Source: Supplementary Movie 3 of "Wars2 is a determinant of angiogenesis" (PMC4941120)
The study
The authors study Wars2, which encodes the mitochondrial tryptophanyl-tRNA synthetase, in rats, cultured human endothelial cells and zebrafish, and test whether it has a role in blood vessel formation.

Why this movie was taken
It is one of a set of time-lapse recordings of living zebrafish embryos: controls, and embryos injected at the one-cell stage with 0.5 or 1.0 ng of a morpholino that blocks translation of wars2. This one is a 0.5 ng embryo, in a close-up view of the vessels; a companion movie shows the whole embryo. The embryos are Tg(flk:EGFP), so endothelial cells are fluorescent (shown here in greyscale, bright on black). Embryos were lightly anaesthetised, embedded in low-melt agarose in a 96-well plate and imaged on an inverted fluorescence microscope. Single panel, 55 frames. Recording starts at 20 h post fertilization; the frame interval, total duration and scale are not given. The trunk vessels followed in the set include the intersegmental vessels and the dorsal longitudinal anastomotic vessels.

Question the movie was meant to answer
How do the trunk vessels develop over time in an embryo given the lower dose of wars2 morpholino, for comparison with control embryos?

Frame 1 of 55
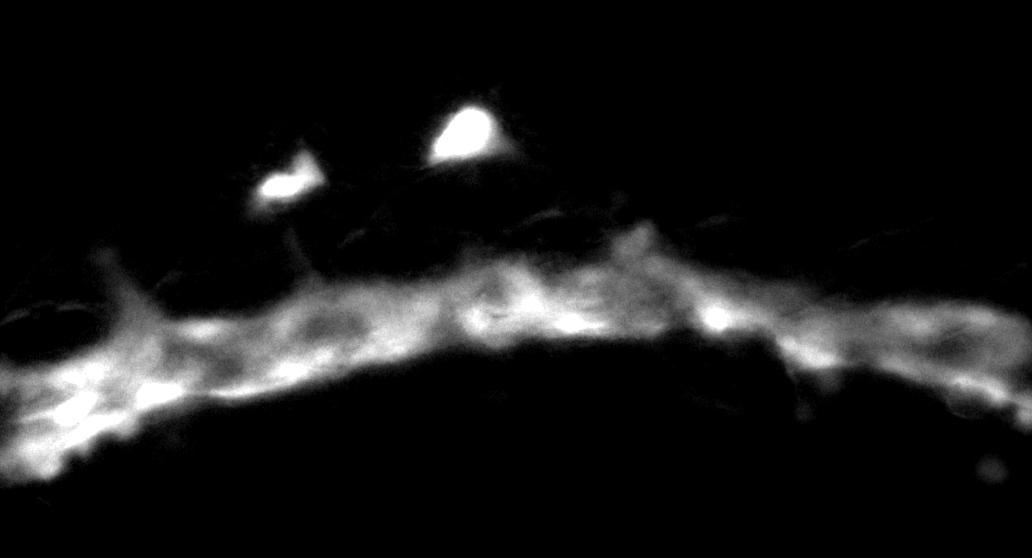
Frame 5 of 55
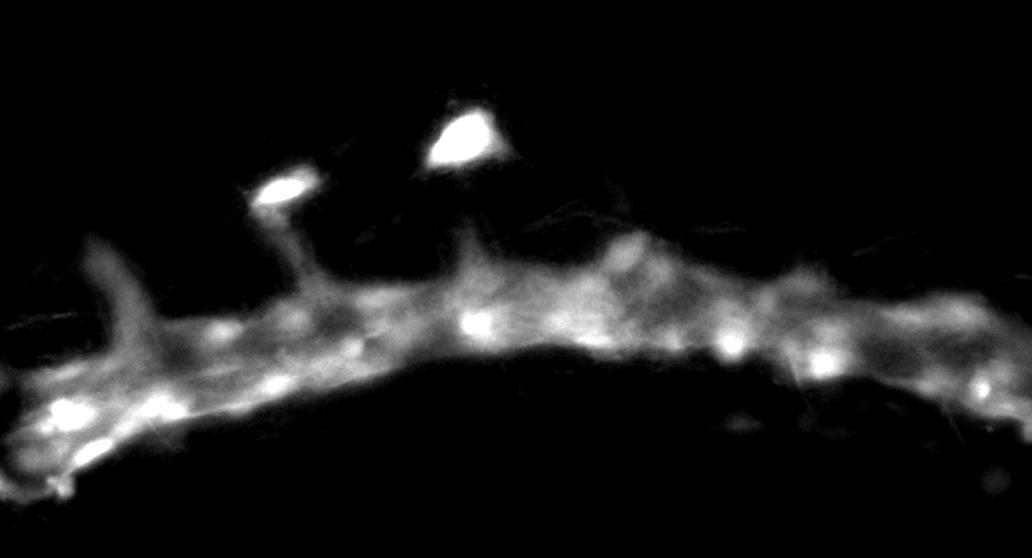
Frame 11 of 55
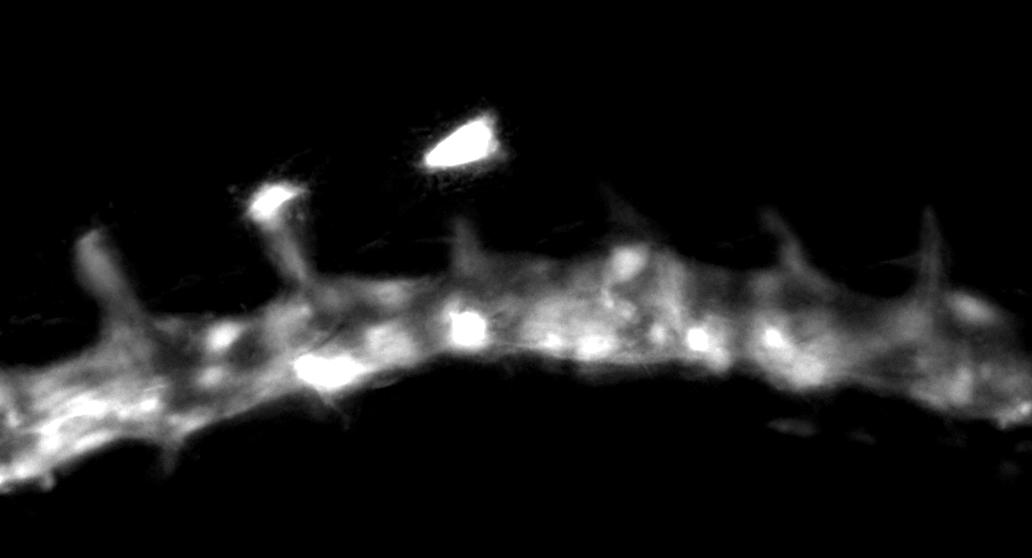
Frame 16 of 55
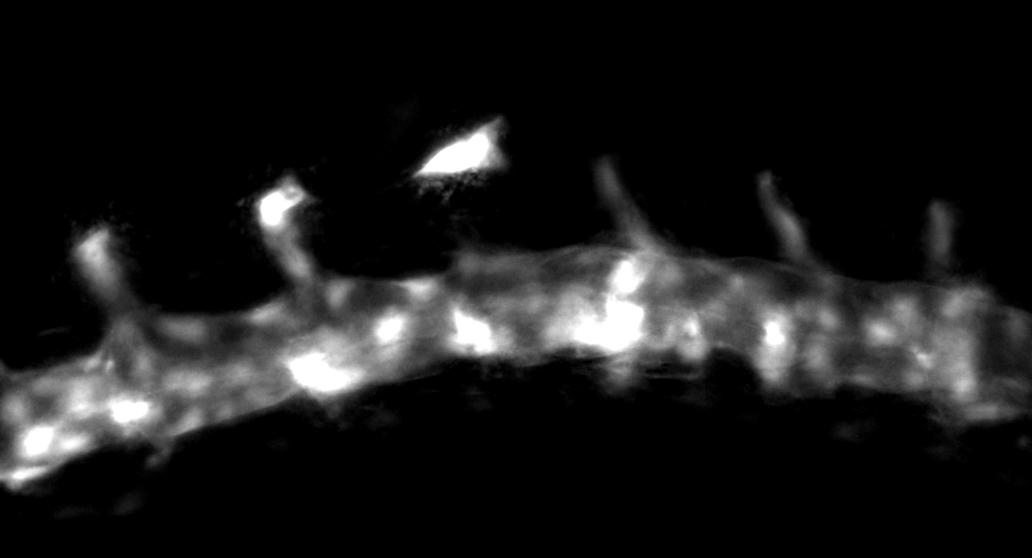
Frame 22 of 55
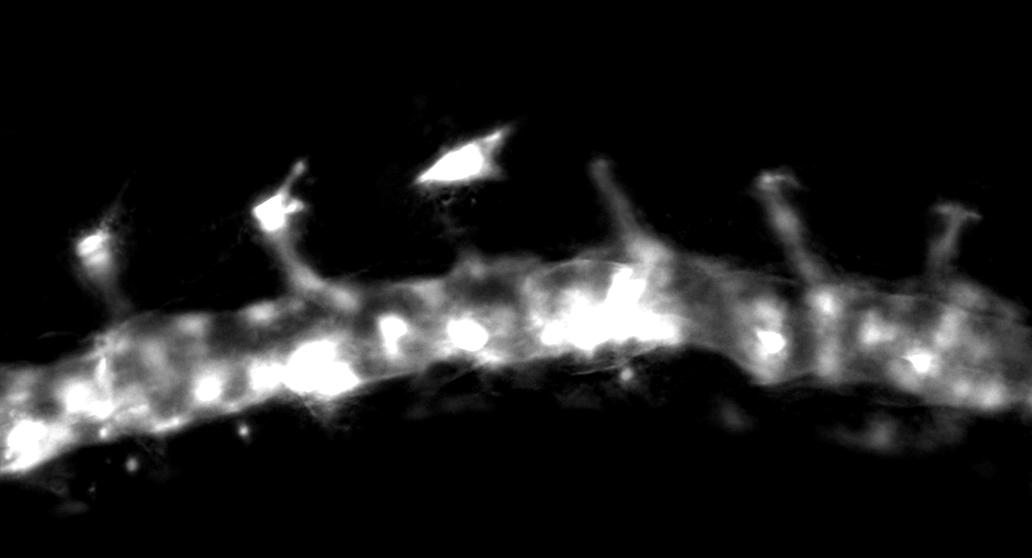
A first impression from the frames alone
Two bright cells lie dorsally before their stalks are visible, sink slightly, then become joined to sprouts from below. Frames: both cells are far brighter than any sprout at frame 1. The third-position cell has no visible link to the aorta until a faint strand appears at about frames 22 to 24 and thickens into a column. Both settle slightly toward the aorta at first instead of leading upward. Established knowledge: primary intersegmental tips normally come out of the aorta and drag a stalk behind them. Inference: they may be early tips on unseen thin stalks, or reporter-positive cells already in place that the aortic sprouts reach and incorporate. The second option would mean these two sprouts, which alone form the bridge, are not ordinary aortic sprouts.

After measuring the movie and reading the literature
Stray vessel cell joined later by aortic sprout
In one zebrafish embryo with reduced wars2, one bright vessel-reporter cell started well above the main artery with no clear visible link to it and was joined by a firm stalk only many frames later, while a similar neighbouring cell was linked almost from the start.

Vessels between body segments normally grow as sprouts: a leading cell leaves the aorta and stays tied to it by a stalk (established knowledge). The first reader saw two bright cells already above the aorta in a 0.5 ng wars2 morphant, and asked whether sprouts from below captured them.

The tests that would settle this, lineage marking before 20 h and depth stacks, cannot be run on these files. What follows is one event: 1 of 2 cells, in 1 of 3 embryos.

Both cells are real; the unclipped whole view of the same embryo shows them too. They behave differently. The second-position cell has a faint strand at frame 1 and is linked by frames 2-5: an ordinary bright tip on a dim stalk. The third-position cell has no detectable path to the aorta in frames 1-13. A stump rises below it, stops short, and fades at frames 14-16 across a focus jump. A beaded strand follows, marginal at frames 24-25 and firm from about frame 27.

Three results weaken a true gap. The detector scored the neighbour's visible strand at only 3 at frame 1, so it misses thin links. In the companion, the gap under the third cell is slightly brighter than adjacent background at four of five frames from 9 to 13, which may be a tether or blur from the stump. And the control has a tip, seen to grow from the aorta, that later becomes almost cut off by a thin neck.

The sinking is partly drift: 34-37 px of motion, of which 13.5 px is shared with the aorta. The rest may be tissue convergence.

No such cell is present at the start in the control or the 1 ng embryo (0 of 2; the 1 ng whole view by eye). The same embryo has faint dorsal patches far anterior, of unknown identity.

I favour an early aortic tip that was separated or barely tethered, with a late stalk (about 55%). An ectopic or somite-derived cell is the main rival (28%); such cells are known to go to the aorta (PMC10495111). Tips lacking stalk partners are known after hlx1 loss (PMC3471071). What is left as new is only the late joining of one dorsal cell. Whether wars2 loss causes it is untested.

The paper reports delayed vessels and missing dorsal links but no isolated cells. Fig. 3g at 1 ng may contain a detached bead, unremarked and at low resolution. This is a lead, not a mechanism.

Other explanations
(1) Ectopic or somite-derived endothelial cell captured by an aortic sprout, about 28%. FOR: no firm link for over 20 frames, stump seen as separate, hardly any other sprout exists at the start; somite-derived endothelial cells are known and meox1 morphants have extra etv2+ cells in somites (PMC10495111). The same embryo also has faint isolated dorsal patches far anterior at frame 1 (one at y97,x178, peak 101), of unknown identity. AGAINST: the known cells go to the aorta; no lineage data here.
(2) Projection or focus: the true stalk lies out of focus, or cell and stump lie on different sides, about 15%. FOR: widefield, dark halos around the bright cells, focus jump at 13-14. AGAINST: cell 2's stalk is visible from frame 2 in the same display; the later column ends on cell 3.
(3) Pure display artefact, about 2%: the unclipped companion shows the cell and a dark gap, though it derives from the same recording.
Sinking as active cell migration is not established; tissue convergence explains it equally.

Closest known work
PMC10495111 (opened, passages), nearest for the rival: dermomyotome-derived endothelial cells leave somites for the aorta; meox1 knockdown gives ectopic etv2+ cells in somites. Same: endothelial cells outside the aorta. Differs: no capture by an intersegmental sprout in the passages read.
PMC3471071 (opened), nearest for the preferred reading: hlx1-deficient cells take only tip/DLAV positions and morphant ISVs are stunted and unconnected. Same: tips with poor stalk supply. Differs: no late joining of an isolated tip.
PMC8440837 (opened, passages): fars2 morphants have fewer complete ISVs and ectopic sprouts at 50 hpf; no such event in the passages read.
PMC4941120 (source, opened): delayed ISVs, missing DLAV links.
PMC2685470 and PMC2808391 (VE-cadherin knockdown) were seen only as search openings.
Left as new: one event, a dorsal cell firmly joined from below only late, in one embryo.

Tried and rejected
Two equivalent cells: rejected, cell 2 is linked by frames 2-5. Drift as the whole cause of sinking: explains about 13 of 37 px. Clipping or splice as the whole cause of the gap: not supported by the companion, but a thin strand is not excluded. Automated blob counts after the first frames were not used: thin-necked tips appear as isolated blobs in the control too, and at threshold 100 even cell 2 counts as separate through frame 12 or later. In the 1 ng detail view one small faint blob (169 px, peak 59) is present at frame 1; it is far dimmer and was not counted as such a cell. Searches gave no direct description of the event. A word search for detachment in PMC4720519 found nothing. No frame interval or scale is given, so no speeds are claimed.

